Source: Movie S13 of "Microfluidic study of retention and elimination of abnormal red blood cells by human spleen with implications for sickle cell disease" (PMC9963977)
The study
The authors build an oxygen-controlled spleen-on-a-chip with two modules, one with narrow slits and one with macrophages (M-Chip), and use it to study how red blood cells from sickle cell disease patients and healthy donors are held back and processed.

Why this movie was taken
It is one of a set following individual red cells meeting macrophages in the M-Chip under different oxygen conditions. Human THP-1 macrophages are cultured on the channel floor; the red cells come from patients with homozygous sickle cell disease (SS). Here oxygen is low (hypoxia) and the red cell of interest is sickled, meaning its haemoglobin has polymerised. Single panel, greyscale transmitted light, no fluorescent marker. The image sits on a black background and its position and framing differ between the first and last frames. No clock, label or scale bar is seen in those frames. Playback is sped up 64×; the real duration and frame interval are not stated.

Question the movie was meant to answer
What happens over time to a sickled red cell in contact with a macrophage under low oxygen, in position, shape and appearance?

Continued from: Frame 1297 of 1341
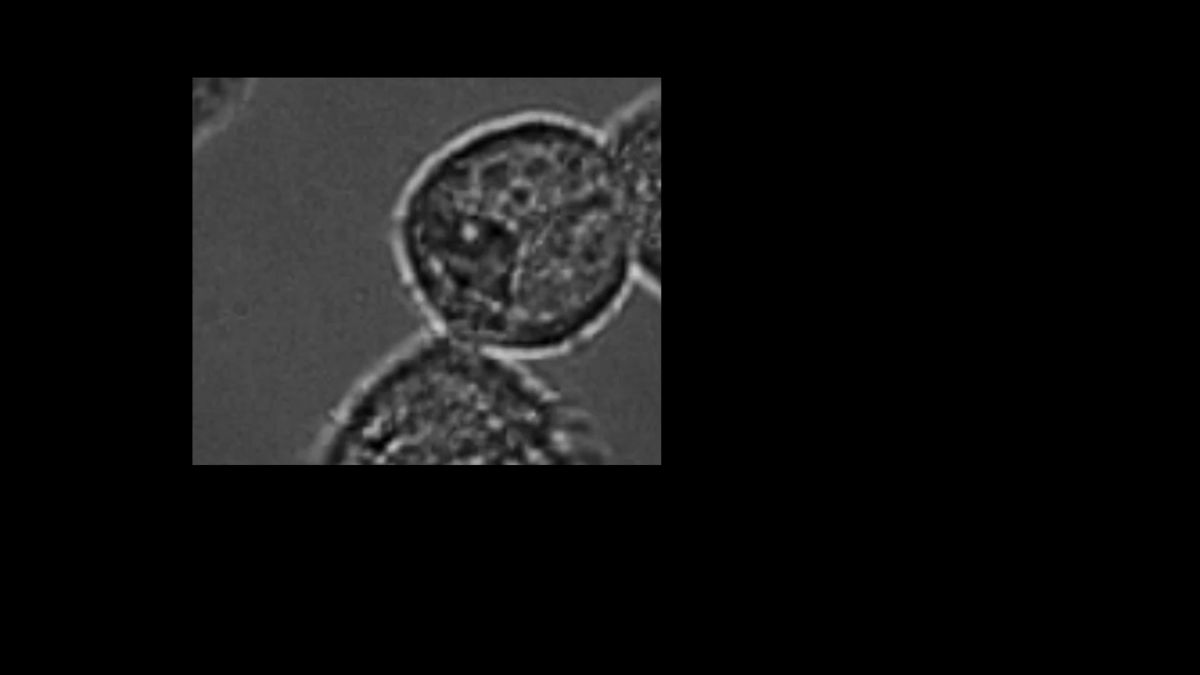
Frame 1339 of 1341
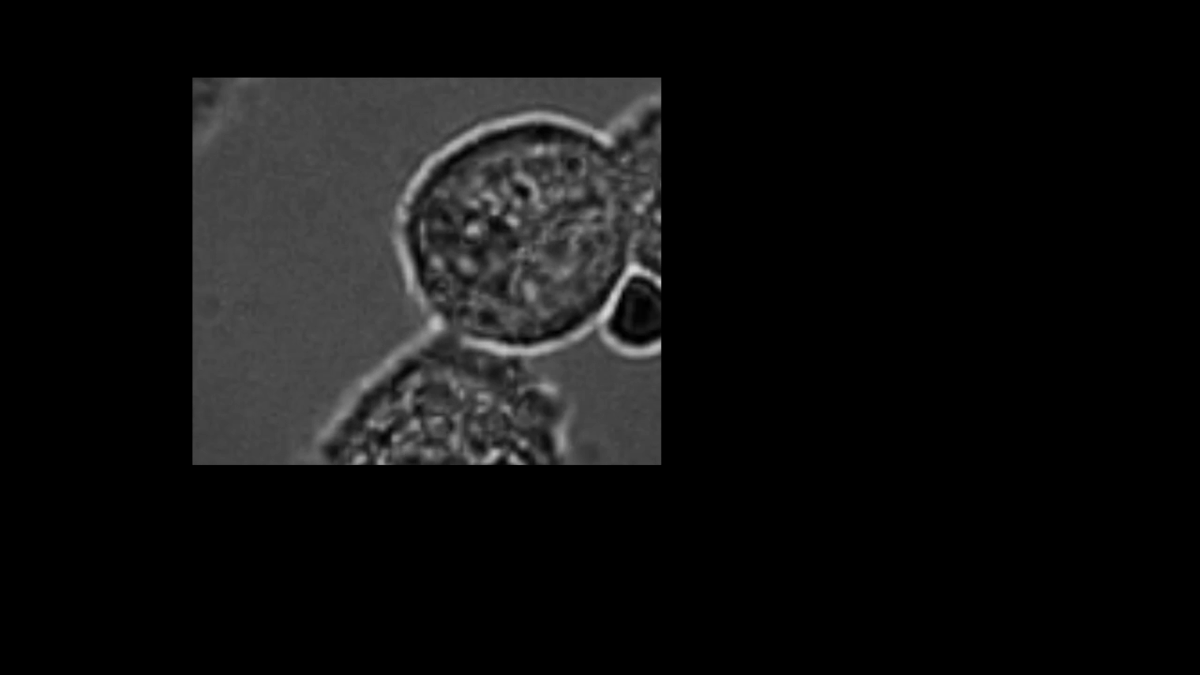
The first macrophage's cargo is losing its distinct form again and, for the first time, also looks somewhat paler. Its interior gradually breaks into dark patches around several persistent bright, round spots, its lower straight edge becomes hard to trace, and its average darkness drops by about a fifth. Haemoglobin loss or phagosome remodelling could do this. However, the presumed nuclear boundary fades too, so focus or tilt probably contributes, and dark material remains. The cargo has not rounded or split into separate smooth bodies, as another engulfed sickled cell does in the study's hypoxia movies. Complete digestion is still unproven as the movie ends.

A very dark, compact, angular cell, probably a dense or sickled red cell, arrives late and lodges in the lower notch at the junction with the far-side neighbour, the opposite side from the notch that held an earlier red cell. It stays while a paler oval red cell touches the first macrophage's opposite flank and leaves. The contrast fits preferential retention of stiff cells, but the notch's shape could trap it, the stay is short before the movie ends, and no cup forms.

The lower macrophage's fringes give way to a blunt lobe, then a smoother edge, while its junction holds.

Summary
A THP-1 macrophage engulfs a sickled red cell under low oxygen, much as splenic macrophages clear stiff, abnormal cells. The real duration is not stated, so times are frame numbers; frames 496–517 repeat 472–493 in a wider view and add no time. At frame 1 the angular red cell is attached outside an unbroken macrophage border. It pivots on this attachment, and by frame 169 the macrophage's margins advance along its sides. Ruffles, probably actin-driven, reach its far tip by about frame 316, then flatten into a smooth sheath by frame 493. The macrophage mostly spreads around the rigid target before drawing it inward: between frames 535 and 703 it rounds up, probably through cortical tension, carrying the cargo's outer end with it. The wedge turns slowly from about frame 538 to 871, and by then a rim of cytoplasm separates it from the border, with its corners intact. After about frame 1100 its outline becomes patchy, while its overall darkness holds until a modest paling after about frame 1300. Other red cells pass or are held for a time, but none is visibly engulfed.

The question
The movie answers this partly. Position is fairly clear: the sickled cell goes from attached outside (frame 1), through wrapping (169–493), to apparently inside (703–871), although transmitted light cannot prove a sealed phagosome. Shape is also fairly clear at first: the cell stays dark and angular, and by frame 871 is about its original length after a temporary apparent shortening near 703, so polymerised haemoglobin probably keeps it stiff during uptake. A non-sickled cell in the study's hypoxia movie S10 is instead drawn into a strand. Its later fate is unclear. The outline fades after 1100, but cargo darkness is nearly constant from 1012 to 1300, so focus, tilt or overlying cytoplasm probably explain much of the patchiness. A drop of about a fifth by 1339 could be early breakdown. In movie S11 another sickled cell under hypoxia ends as separate, round dark bodies, and in S15 an internalised cell rounds and splits in the reoxygenation movie; neither form is reached here, so digestion is not shown.

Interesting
First, the cargo turned as a rigid wedge by nearly 30 degrees (frames 538–871). The turn began while the macrophage was rounding up and continued after its outline had settled, so rounding alone does not easily explain it. Motor forces on the phagosome could contribute, and the stiff polymer could delay breakdown. I am fairly sure of the turning, unsure of its cause. Inhibiting dynein or myosin, reoxygenating after uptake, and labelling the red cell with a pH-sensitive dye would test these ideas.

Second, bright pockets beside the embedded corners changed and persisted during wrapping (frames 169–535), though some thinned as the sheath smoothed. They may be fluid where membrane cannot hug a rigid corner, which could slow sealing. Confidence is moderate to low, since refraction also contributes. A fluid-phase dye and membrane label in confocal stacks, comparing sickled with rounded targets, would test this.

Third, a dark, elongated red cell rested against the sheath's outer end, travelled along the macrophage's border, and then stood in the upper notch between two macrophages for about 170 frames of new footage before sliding off (about 475–685). Another dark cell lodged in the lower notch of the same junction at the end (1333–1339), while paler oval cells left the open flank quickly. Stiffness, adhesion or geometry could retain them; with so few cells, confidence is low. Dwell times with blocked receptors, and with inert particles of similar shape, would separate these.

